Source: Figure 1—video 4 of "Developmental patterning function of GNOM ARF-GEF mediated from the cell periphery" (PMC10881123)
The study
The authors ask where in Arabidopsis thaliana cells GNOM (GN), a regulator of ARF small GTPases in membrane trafficking, is found and acts in developmental patterning, and compare it with its close homologue GNL1.

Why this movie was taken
It is the drug-treated member of a pair; a mock-treated movie is the control. Epidermis of dark-grown (etiolated) seedling hypocotyls was filmed after 1 hr in 50 µM Brefeldin A (BFA), an inhibitor of sensitive ARF-GEFs, including GN. The line carries GN-GFP under the GN promoter and also VAN3-mRFP; only GN-GFP is shown, in greyscale, brighter meaning more signal. TIRF microscopy was used, which shows fluorescence at the plasma membrane and in the cytosol just beneath it. Single panel. One image per second with 200 ms exposure; printed clock 00:01 to 01:40 (min:s). The file has more frames than distinct images, so some are repeated. Scale bar 10 µm.

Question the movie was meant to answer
How is GN-GFP distributed at and near the cell surface after BFA treatment, and how does its signal behave over time?

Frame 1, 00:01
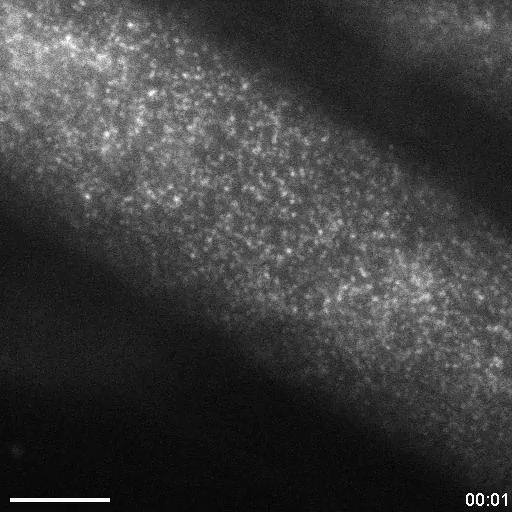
GNOM is a cytosolic ARF-GEF that works when it docks on membranes, where its catalytic Sec7 domain makes an ARF GTPase swap GDP for GTP. Active ARF then anchors in the membrane and recruits coat proteins and other trafficking effectors. In other work GN has been placed at the Golgi and the cell periphery, and losing it disrupts developmental patterning, including auxin-related patterning. BFA wedges between a sensitive Sec7 domain and ARF-GDP, stalling exchange and, in many systems, holding the GEF on membranes. The movie therefore asks where GN sits near the surface, and how long it stays, when its reaction is blocked.

After 1 hr in BFA, GN-GFP is still abundant at the surface of this elongated epidermal cell: hundreds of small, closely packed puncta sit on a diffuse background that probably includes cytosolic GN just beneath the membrane. Puncta vary in brightness, suggesting different numbers of GN molecules, and some adjoin in short rows or clumps. Hazier, brighter patches may be GN in deeper cytoplasm or on endomembranes. The cell's flanks fade as they curve out of TIRF range, so this does not show GN-free membrane. One frame cannot reveal residence times, or whether BFA raised the density without the mock control.

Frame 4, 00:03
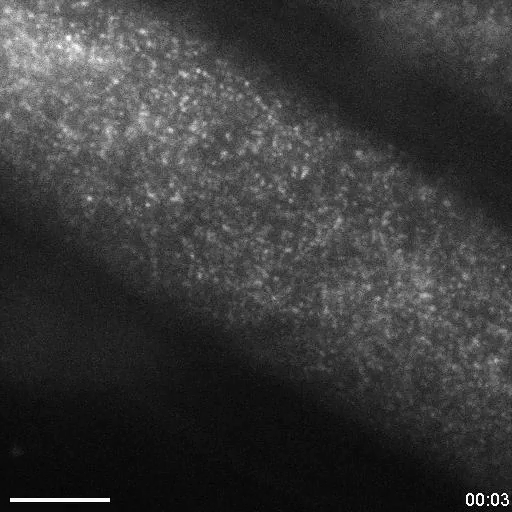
GN's surface population turns over partly within 2 s: the field stays densely punctate, but its individual members behave differently. A few puncta hold their places in all three successive images, including an isolated one near the lower flank and a small pair or cluster in mid-cell, so some GN sites last at least 2 s. Many of their neighbours fade, brighten or lose a traceable match from one second to the next.

BFA has therefore not frozen the whole visible pool. The lasting spots may be GN held on membrane by the stalled ARF complex. The changing ones could be GN exchanging with the cytosol, puncta sliding sideways, or small endomembranes moving in and out of TIRF range. One image per second cannot separate these, and dim spots also flicker with noise.

GN signal falls by about a fifth in the middle and far half of the cell, while the brighter end keeps its level. Bleaching alone should not spare one end, so GN-bearing cytoplasm has probably shifted there, or those parts have moved slightly out of TIRF range. Without the mock control, none of this behaviour can be assigned to BFA.

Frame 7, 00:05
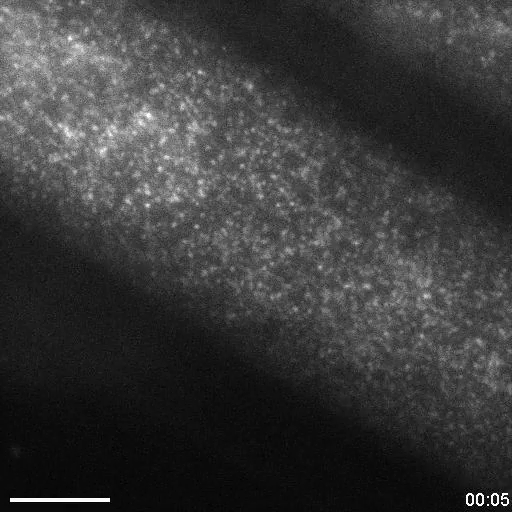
GN's near-surface pool now redistributes regionally while some membrane sites stay put. Between 00:03 and 00:05 the diffuse signal weakens near one flank of the cell's brighter end and strengthens several micrometres away, toward the opposite flank. That is too fast for new GN synthesis. It more probably reflects streaming that carries GN-containing cytoplasm or endomembranes under the plasma membrane, though a small change in depth could contribute, since the neighbouring cell also brightens.

Against this shifting background, two sites near the lower flank hold position over three images, one of them brightening by 00:05, as expected if they are anchored at the membrane. The isolated punctum noted earlier is brightest at 00:04 and then dims sharply, so a lasting site can still change its GN load or its depth. Whether BFA lengthens these residence times still needs the control.

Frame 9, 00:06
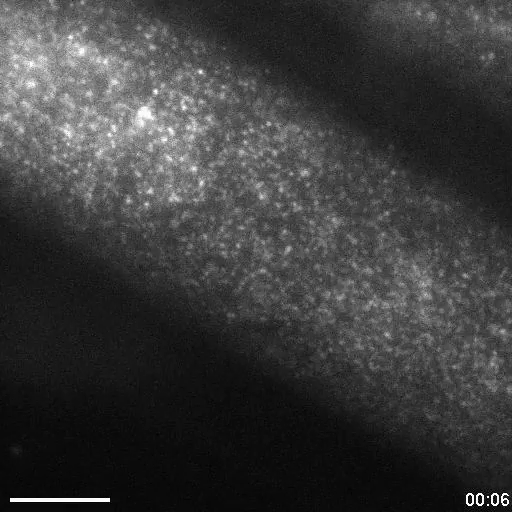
GN's near-surface pool gains a larger structure within this one second. A small cluster of puncta in the cell's brighter end becomes a compact body roughly 1.5–2 µm across, too wide for a single diffraction-limited site. GN-bearing endomembrane, probably a Golgi stack or BFA-induced aggregate, may have moved up toward the plasma membrane, since streaming can do this in a second. Rapid GN recruitment or converging puncta could look similar, and without an organelle marker its identity stays open.

Diffuse signal also rises around it and toward that end of the cell, while part of the nearby row of brighter patches disperses, supporting moving cytoplasm over steady bleaching. The far half does not brighten, so a uniform change in illumination is unlikely.

Meanwhile the two sites near the lower flank and another near the opposite flank keep their positions, consistent with GN anchored at the plasma membrane while deeper material moves past.

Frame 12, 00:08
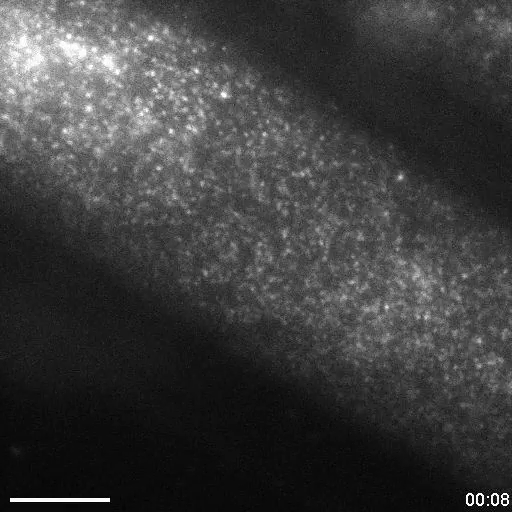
GN's near-surface pool keeps rearranging, and the larger structure seen at 00:06 proves short-lived. By 00:07 it has loosened into smaller spots at the same place, and by 00:08 only a dim cluster of puncta remains there. That argues against a stable aggregate parked beneath the membrane. It fits better with endomembrane sinking or breaking up, or several puncta briefly overlapping.

Meanwhile GN-rich patches build up over both seconds along the opposite flank of the same cell end, while diffuse signal thins toward the lower flank. Streaming cytoplasm and endomembranes probably explain this, though a change in depth could add to it.

Individual sites behave differently. One punctum near the upper flank stays almost in place, and another, first clear at 00:07, brightens there by 00:08, as if recruiting GN or moving closer to the surface. A third, farther along that flank, shifts nearly 1 µm over 2 s while brightening, if it is the same spot. That would suit a small mobile compartment more than a fixed membrane site, so some of the apparent turnover is probably movement.

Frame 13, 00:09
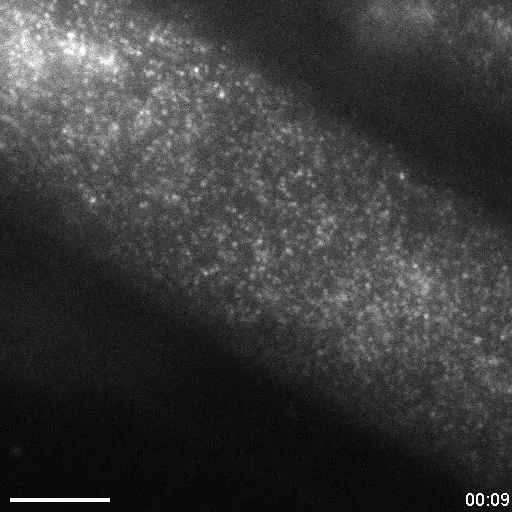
GN's membrane sites in the cell's brighter end carry less signal after this second, and several do so without moving. At least three puncta there keep their positions but dim to different degrees, and another loses any clear match. Some GN may be leaving for the cytosol while the site itself persists. The diffuse signal around them also thins, however, so membrane or cytoplasm moving slightly deeper could contribute.

The loss is not general. Toward the lower flank, one site brightens strongly where only faint signal lay before, and a lasting punctum farther along gains neighbours in a short row. Three bright sites near the upper flank persist within about 0.3 µm, so the one suspected of travelling barely moves this time, making a freely mobile compartment less certain.

GN loading thus appears to vary site by site over about 1 s despite BFA. Exchange and depth changes remain unresolved, and comparison with the mock is still needed.

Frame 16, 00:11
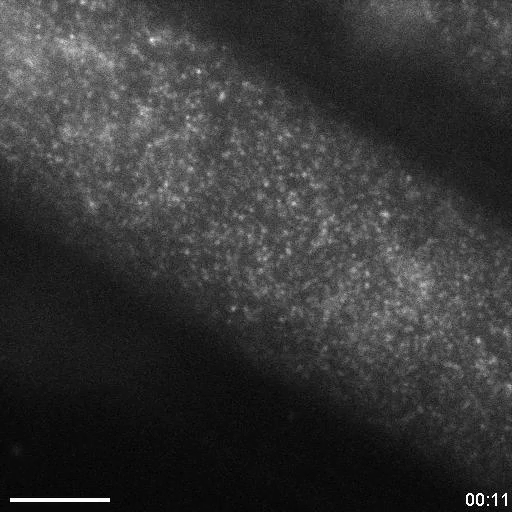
GN leaves the near-surface zone in bulk at the cell's brighter end, while several individual membrane sites there remain. The hazy GN-rich patches near the upper flank shrink by 00:10 and largely disperse by 00:11. Signal in the far half changes much less, so bleaching alone would not explain the loss. Streaming has probably carried GN-bearing cytoplasm or endomembrane away or deeper, though the neighbouring cell's patch also fades, so a slight depth change may contribute.

Two puncta near the upper flank hold position within about 0.3 µm, dimmer than before, and a third site along that flank sharpens. The lower-flank site that brightened at 00:09 becomes part of a short streak at 00:10, then a broader, weaker spot in nearly the same place. GN may be leaving a persistent site, or nearby compartments may be passing. The short row farther along fades, while another spot brightens in mid-cell. Surface sites thus outlast the deeper patches but keep changing their GN load despite BFA.

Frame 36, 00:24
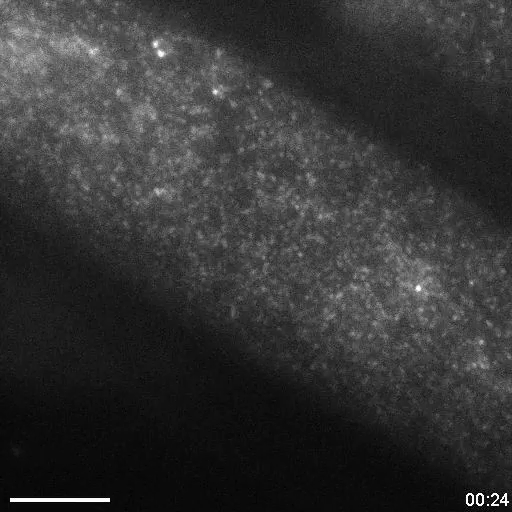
GN's surface population becomes more uneven over these 13 s: a few sites gain or hold strong signal while the dense field of ordinary puncta fades gradually. Near the upper flank, one punctum stays traceable throughout, brightens sharply by 00:22 and resolves into two adjacent bright spots by 00:24. GN may be accumulating at a persistent site, or GN-bearing compartments may be gathering there. A second site, farther along that flank, lasts the whole interval, briefly paired, but creeps about 0.7 µm in a different direction, so neither field drift nor directed streaming explains it well. It is probably a weakly tethered compartment.

In the far half, an intense punctum appears between 00:22 and 00:24, more like arrival from below than slow loading. The general fading now includes the far half and probably reflects bleaching, perhaps with some depth change; the sharp bright spots argue against simple defocus. Longer-lived GN sites therefore exist under BFA, but only the mock can show whether BFA produced them.

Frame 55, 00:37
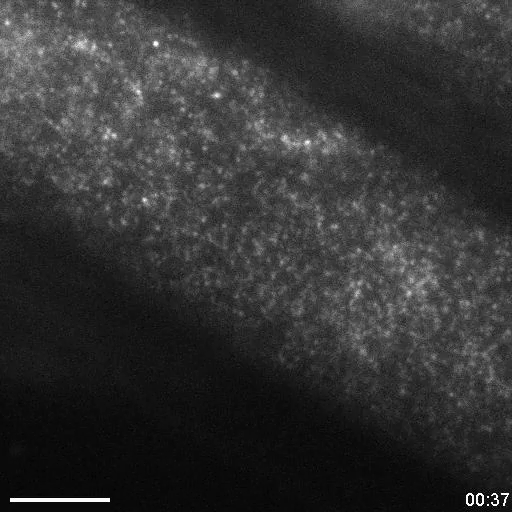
GN now shows long-lived surface sites with very different fates. Of the bright pair near the upper flank, one member stays within about 0.3 µm throughout, while its partner shifts nearly 1 µm by 00:26 and is gone by 00:28. This favours separate GN-bearing compartments that met briefly over one site splitting. The second upper-flank site also lasts all 13 s with little net movement. The intense far-half punctum stays put until at least 00:33, then vanishes by 00:35 while the haze around it remains. Such an abrupt end suits release or departure inward better than gradual bleaching.

Around 00:30 puncta sharpen across the field, so a depth or focus shift probably contributed to the fading I attributed mainly to bleaching. Puncta near the lower flank also become distinct then, one holding place to 00:37 as it dims. By 00:37 a GN-rich row has gathered along the upper flank, probably endomembranes carried there by streaming. BFA thus leaves GN sites lasting 10 s or more alongside mobile material; whether it prolongs them needs the mock.

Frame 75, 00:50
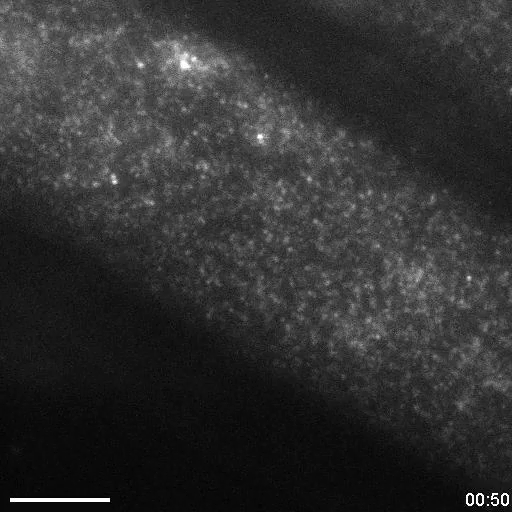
GN-bearing compartments gather at the upper flank of the cell's brighter end. Separate puncta appear by 00:41–00:43, crowd into a cluster by 00:45, and include a compact bright body from about 00:46 that shifts only about 1 µm by 00:50. Such stepwise build-up suggests endomembranes delivered by streaming and briefly retained, perhaps a BFA-induced aggregate, more than direct GN recruitment to one site. A neighbouring punctum remains traceable from about 00:41, creeping roughly 1 µm.

The two long-lived upper-flank sites are still present at 00:41, one already faint, then are lost as discrete spots, so these associations are finite. GN persists for all 13 s at one lower-flank site, weakening and changing shape, while another resolves into a close pair. The flank row shows a bright punctum at 00:39, disperses into a 2–3 µm patch by 00:41, and regains a punctum at nearly the same place by 00:50, suggesting a reused site or chance passage.

The ordinary puncta stay dense but fade slightly, consistent with bleaching.

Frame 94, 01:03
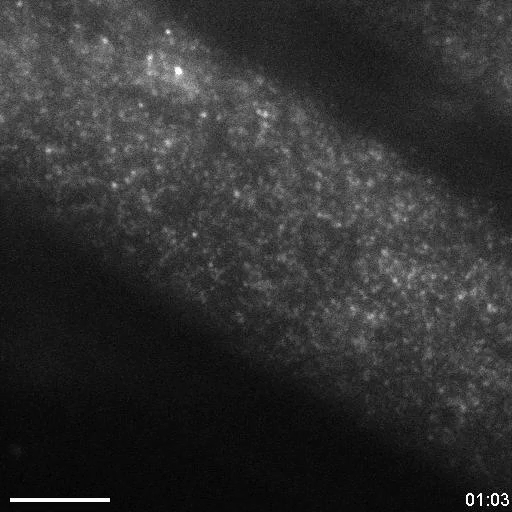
GN-bearing material at the upper flank disperses and then gathers again nearby. The compact body persists to 00:52, breaks into weak spots by 00:54 and is only haze at 00:57. A new bright body, with a short GN-rich streak beside it, stands there by 01:00, within about 1 µm of the old position, and remains at 01:03. This weakens my suggestion of a stable BFA-induced aggregate; endomembranes repeatedly entering a cortical region where they pause, or moving in depth there, fit better.

One lower-flank site behaves differently. Its close pair becomes a single bright punctum by 00:52, dims sharply by 00:57, yet stays within about 0.3 µm to 01:03, so GN load or depth varies while the location endures. A neighbouring site remains traceable until about 00:57. The flank-row punctum disperses by 00:57, and the bright far-half punctum is lost by 00:54.

Long-lived sites and transient compartments therefore still coexist over a dense GN population; BFA's contribution needs the mock.

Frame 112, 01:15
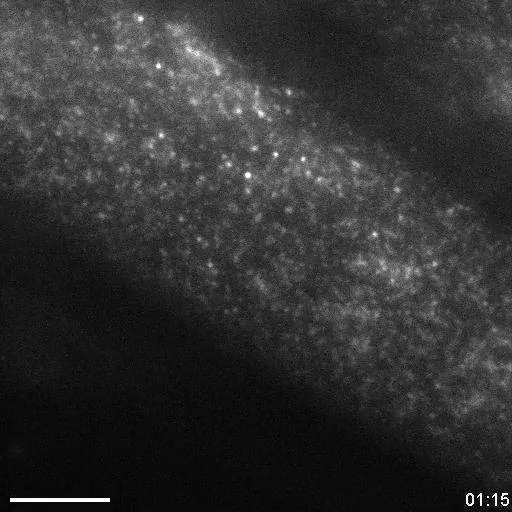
GN-bearing compartments now travel along the upper flank, the clearest sign so far of directed transport. Two bright spots lie there at 01:04, so the first step may pass from one to the other; from 01:05 a single body can be followed, moving about 5 µm by 01:11 at roughly 0.8 µm/s and then pausing until 01:14. In leaf cells of a Nicotiana species, Golgi and other organelles move by myosin-dependent transport at mean speeds of 0.6–1.5 µm/s (PMC4591342), so this is probably a transported compartment. It weakens the idea of a body confined to one cortical region. Close by, another intense punctum moves about 2 µm the opposite way from 01:08 to 01:11, if correctly matched, so one common flow does not carry everything.

From 01:11, short streaks and a GN-rich band develop along this flank, perhaps elongated endomembrane or a cytoplasmic strand.

Smaller sites nearer the lower flank barely move. The older one stays within about 0.3 µm until at least 01:08 while dimming. A separate site about 1.2 µm away, faint at 01:03, brightens sharply by 01:05, fades at 01:09 and rebrightens at 01:10, almost in place. GN loading or depth therefore varies at sites that themselves appear tethered.

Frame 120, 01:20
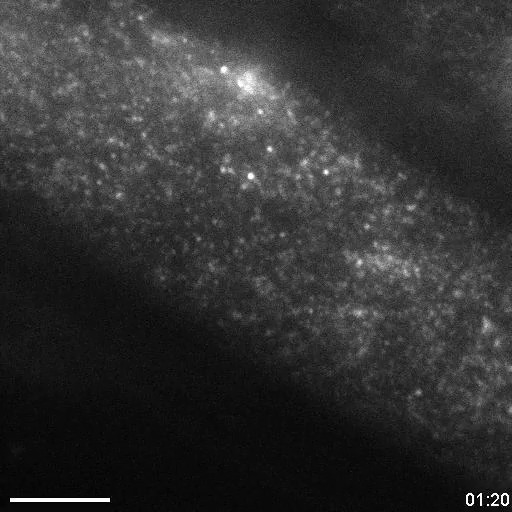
GN-bearing material gathers into a large, bright structure at the upper flank. The diffuse band and streaks at 01:15 give way by 01:17 to a compact body, which grows to roughly 2–3 µm across by 01:18 and creeps only about 1 µm by 01:19. By 01:20 a dimmer, broader patch lies about 4 µm farther along the flank. If this is the same material, it resumed stop-and-go movement while loosening or sinking. Its size and surrounding haze suggest clustered endomembranes, possibly a mobile BFA-induced aggregate, though only an organelle marker and the mock could establish that.

Meanwhile an intense mid-cell punctum stays within about 0.3 µm and keeps most of its brightness throughout, so the passing material does not drag it along. It is probably a tethered site with a stable GN load. A neighbour, if correctly matched, brightens by 01:17, then dims and shifts over 1 µm by 01:18 before nearly stopping, more like a mobile compartment. GN's fixed and transported pools thus still coexist under BFA.

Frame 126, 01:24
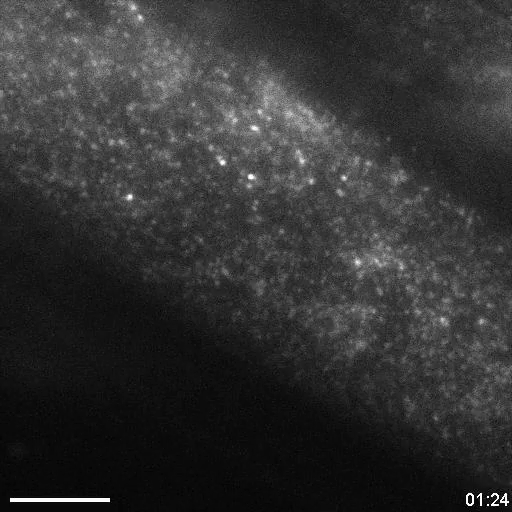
GN-bearing material at the upper flank keeps moving along the cell and then disperses. The patch advances about 2 µm by 01:21, tightening into a bright core ringed by puncta, then spreads into a rounder patch by 01:22 and a faint elongated band by 01:24. The brief rebrightening suggests that part of its dimming at 01:20 was depth. Its breakup suits loosely clustered endomembranes in streaming cytoplasm better than the cohesive BFA-induced aggregate I suggested.

The intense mid-cell punctum stays within about 0.4 µm throughout, strengthening the case for tethering. Its neighbour brightens by 01:22 with little movement, then creeps about 1 µm toward the upper flank, so a compartment may load GN, or rise, before moving. A bright upper-flank punctum barely moves until 01:22, shifts about 1 µm by 01:23 and is gone by 01:24, probably released or carried inward.

In the far half, one punctum holds position while spots around it rearrange. GN's surface and mobile pools both persist under BFA.

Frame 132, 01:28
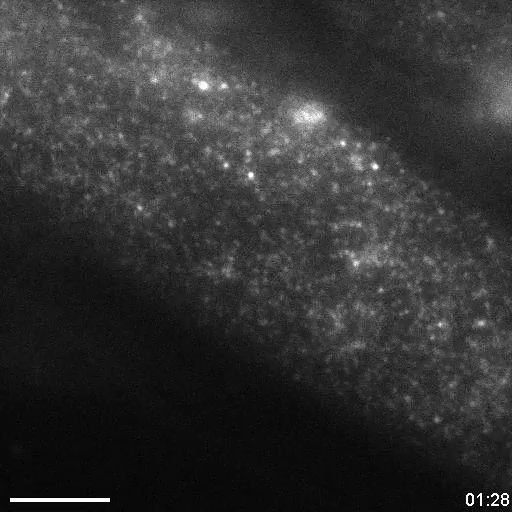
GN-bearing material gathers again at the upper flank and moves along the cell toward its far half. The faint band of 01:24 is little more than haze at 01:25, sharpens almost in place into an elongated streak by 01:26, then becomes a broad patch about 3 µm onward by 01:27. It advances only about 1 µm more as it compacts by 01:28. This pause, run and slowing fits endomembranes clustering on a transport path better than GN recruitment at one site. The breakup I described at 01:24 may therefore have been partly sinking or loosening, not final dispersal.

An intense punctum appears farther back along this flank by 01:27 and shifts under 1 µm by 01:28, probably a compartment arriving near the surface.

The tethered mid-cell punctum stays within about 0.2 µm, dimming slightly. A nearby punctum wanders nearly 1 µm and weakens. The bright lower-flank one dims by 01:26 to a faint patch about 1 µm farther on, which then stays there to 01:28 and regains a small core. This is probably the same compartment, changing its GN load or sinking slightly as it creeps. GN's anchored and mobile pools remain distinct under BFA.

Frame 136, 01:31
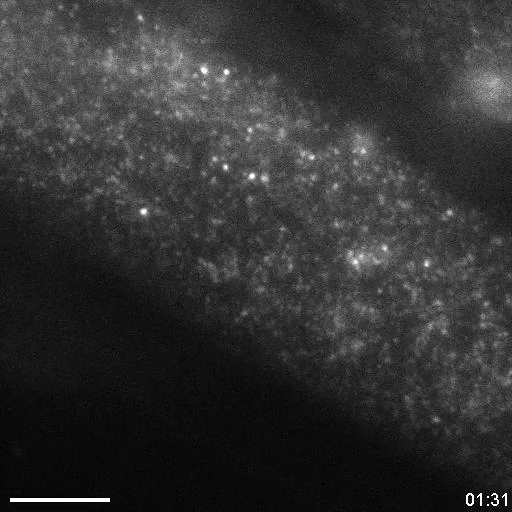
GN-bearing material at the upper flank resumes its run: the patch that had been compacting at 01:28 travels about 6 µm toward the far half in 3 s, fastest in the last second, while dimming and loosening to haze around a few puncta. Motion at roughly 2 µm/s again suits clustered endomembranes carried by streaming, probably actin–myosin driven. Its fading is more likely loosening or sinking than GN release.

Fixed sites stay behind. The tethered mid-cell punctum remains within about 0.2 µm, joined by a neighbour that becomes distinct beside it. Near the lower flank, a faint spot brightens strongly by 01:29 almost in place and stays bright to 01:31, shifting about 0.5 µm, as expected if a weakly tethered site loads GN or moves closer to the surface. A far-half cluster also gains signal around a punctum that holds position. The intense upper-flank punctum of 01:28 is lost within a second, and other mobile spots appear nearby. Loading and transport thus continue under BFA.

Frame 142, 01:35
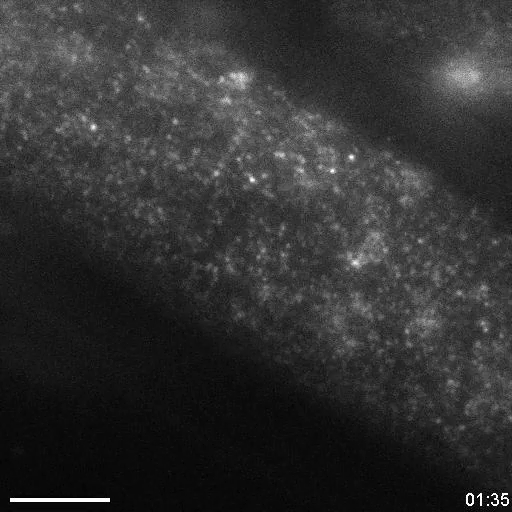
GNOM (GN) moves at different speeds within a small area of cortex, showing that its compartments are not all carried together. Near the upper flank, one punctum brightens by 01:32 and creeps about 2.5 µm toward the far half by 01:35, roughly 0.6 µm/s and slower than the earlier runs. A site close by brightens almost in place from 01:33. The first is probably a weakly driven compartment, the second a tethered one.

The patch that ran until 01:31 scatters into faint spots and haze farther along. Behind it, the bright pair changes to one moving spot, then to new puncta by 01:34 and a 2–3 µm body by 01:35, again suggesting clustering endomembranes.

In the far-half cluster, two puncta stay within about 0.3 µm while the haze around them spreads and changes shape. The tethered mid-cell punctum also holds position, dimming and partly recovering, so its GN load or depth varies. The lower-flank site drifts about 1.3 µm as it fades, is still a faint spot at 01:34, and merges into haze by 01:35.

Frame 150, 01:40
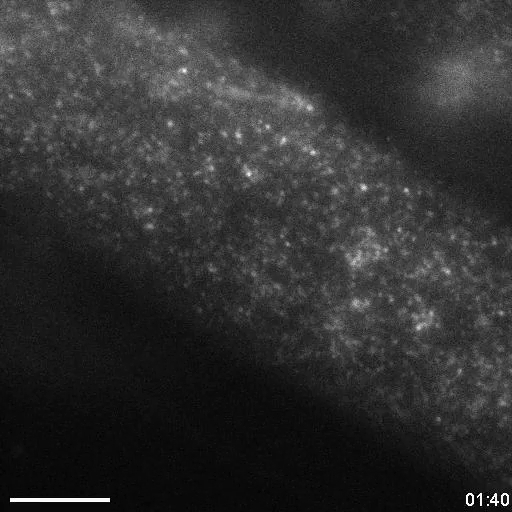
GN-bearing material runs along the upper flank once more, while smaller GN sites nearby follow other paths. The body of 01:35 breaks into separate puncta by 01:37, regroups, then speeds up, its front covering 7–8 µm in 5 s and trailing a long band by 01:40. This suits endomembranes stretched along a streaming strand. Close by, the punctum that crept toward the far half until 01:35 reverses, moving back nearly 3 µm by 01:40 at about 0.5 µm/s and dimming at the end. One compartment can thus travel both ways, probably by switching track or motor, so bulk flow alone does not move it.

The mid-cell punctum shifts about 0.7 µm by 01:37 and then holds, so its tether is looser than I implied. The far-half cluster is firmer: one punctum stays within about 0.3 µm, though dimmer, as the surrounding haze rearranges.

The movie thus ends with GN still in dense surface puncta, some lasting seconds to tens of seconds, above a mobile deeper pool. BFA has not abolished GN's surface presence. The mock movie shows fewer, better separated puncta, so the density here is probably raised by BFA, although each condition is a single short recording.

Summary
GNOM (GN) activates ARF GTPases when it docks on membranes from the cytosol, and BFA can stall that reaction with GN still membrane-bound. After 1 hr in BFA, GN-GFP fills the cell surface with small puncta over a diffuse, probably cytosolic pool (00:01). Many puncta change within 1–2 s, while some sites last: two near the upper flank remain traceable for about half a minute (00:12–00:41), and a mid-cell punctum from about 01:15 to 01:40 with small shifts.

Larger GN-bearing bodies, probably endomembranes, gather and loosen beneath the surface (00:06–00:08, 00:41–00:57). Some run along the upper flank at roughly 1–2 µm/s, faster in single seconds, with pauses, consistent with actin–myosin streaming (01:05–01:14, 01:19–01:31, 01:35–01:40). Mean signal falls by about a quarter, mostly before 00:50 and unevenly along the cell, so redistribution and depth changes contribute besides bleaching. GN therefore occupies persistent, short-lived and travelling pools under BFA.

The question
GN-GFP remains at or near the surface after BFA as a dense punctate population plus diffuse signal, from 00:01 to 01:40. The mock movie, also of hypocotyl epidermis, shows fewer, better separated puncta: by the same contrast criterion, about 0.35 per µm² against roughly 0.6 here. A second BFA recording is as dense as this one. BFA thus probably increases the number of visible GN puncta, as expected if stalled exchange holds more GN on membrane.

Longer residence is not evident. The surface pattern loses its resemblance to itself faster here than in the mock: after 8 s about 30% of the one-second correlation remains, against 50–60%. Long-lived puncta occur in both. Crowding, weaker puncta and streaming could all produce this difference, and one image per second cannot separate GN exchange from movement or depth change. With a single mock recording and possibly different display settings, more cells are needed.

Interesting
1. A GN punctum creeps about 2.5 µm toward the far half, then reverses and returns nearly 3 µm (01:31–01:40) while a larger body runs forward nearby. It may switch actin tracks or motors. I am fairly confident in the motion, less in the cause. Imaging actin with GN, then applying latrunculin B, would test it.

2. Some sites brighten and dim almost in place (01:03–01:11, 01:28–01:31), perhaps by repeated GN loading, although depth changes could mimic this. Confidence is low to moderate. Faster imaging with a plasma-membrane marker and FRAP would help; a BFA-resistant GN would show whether stalled exchange matters.

3. A far-half cluster keeps one punctum within about 0.4 µm while its haze rearranges (01:24–01:40), suggesting a cortical region that retains GN-bearing membrane. It could be a BFA-induced assembly or a normal docking site. Confidence is low. In the companion two-colour BFA movies, GN and VAN3-mRFP patterns coincide only weakly, so VAN3 alone may not identify it; Golgi, trans-Golgi and ER markers, with BFA washout in the same cell, could.

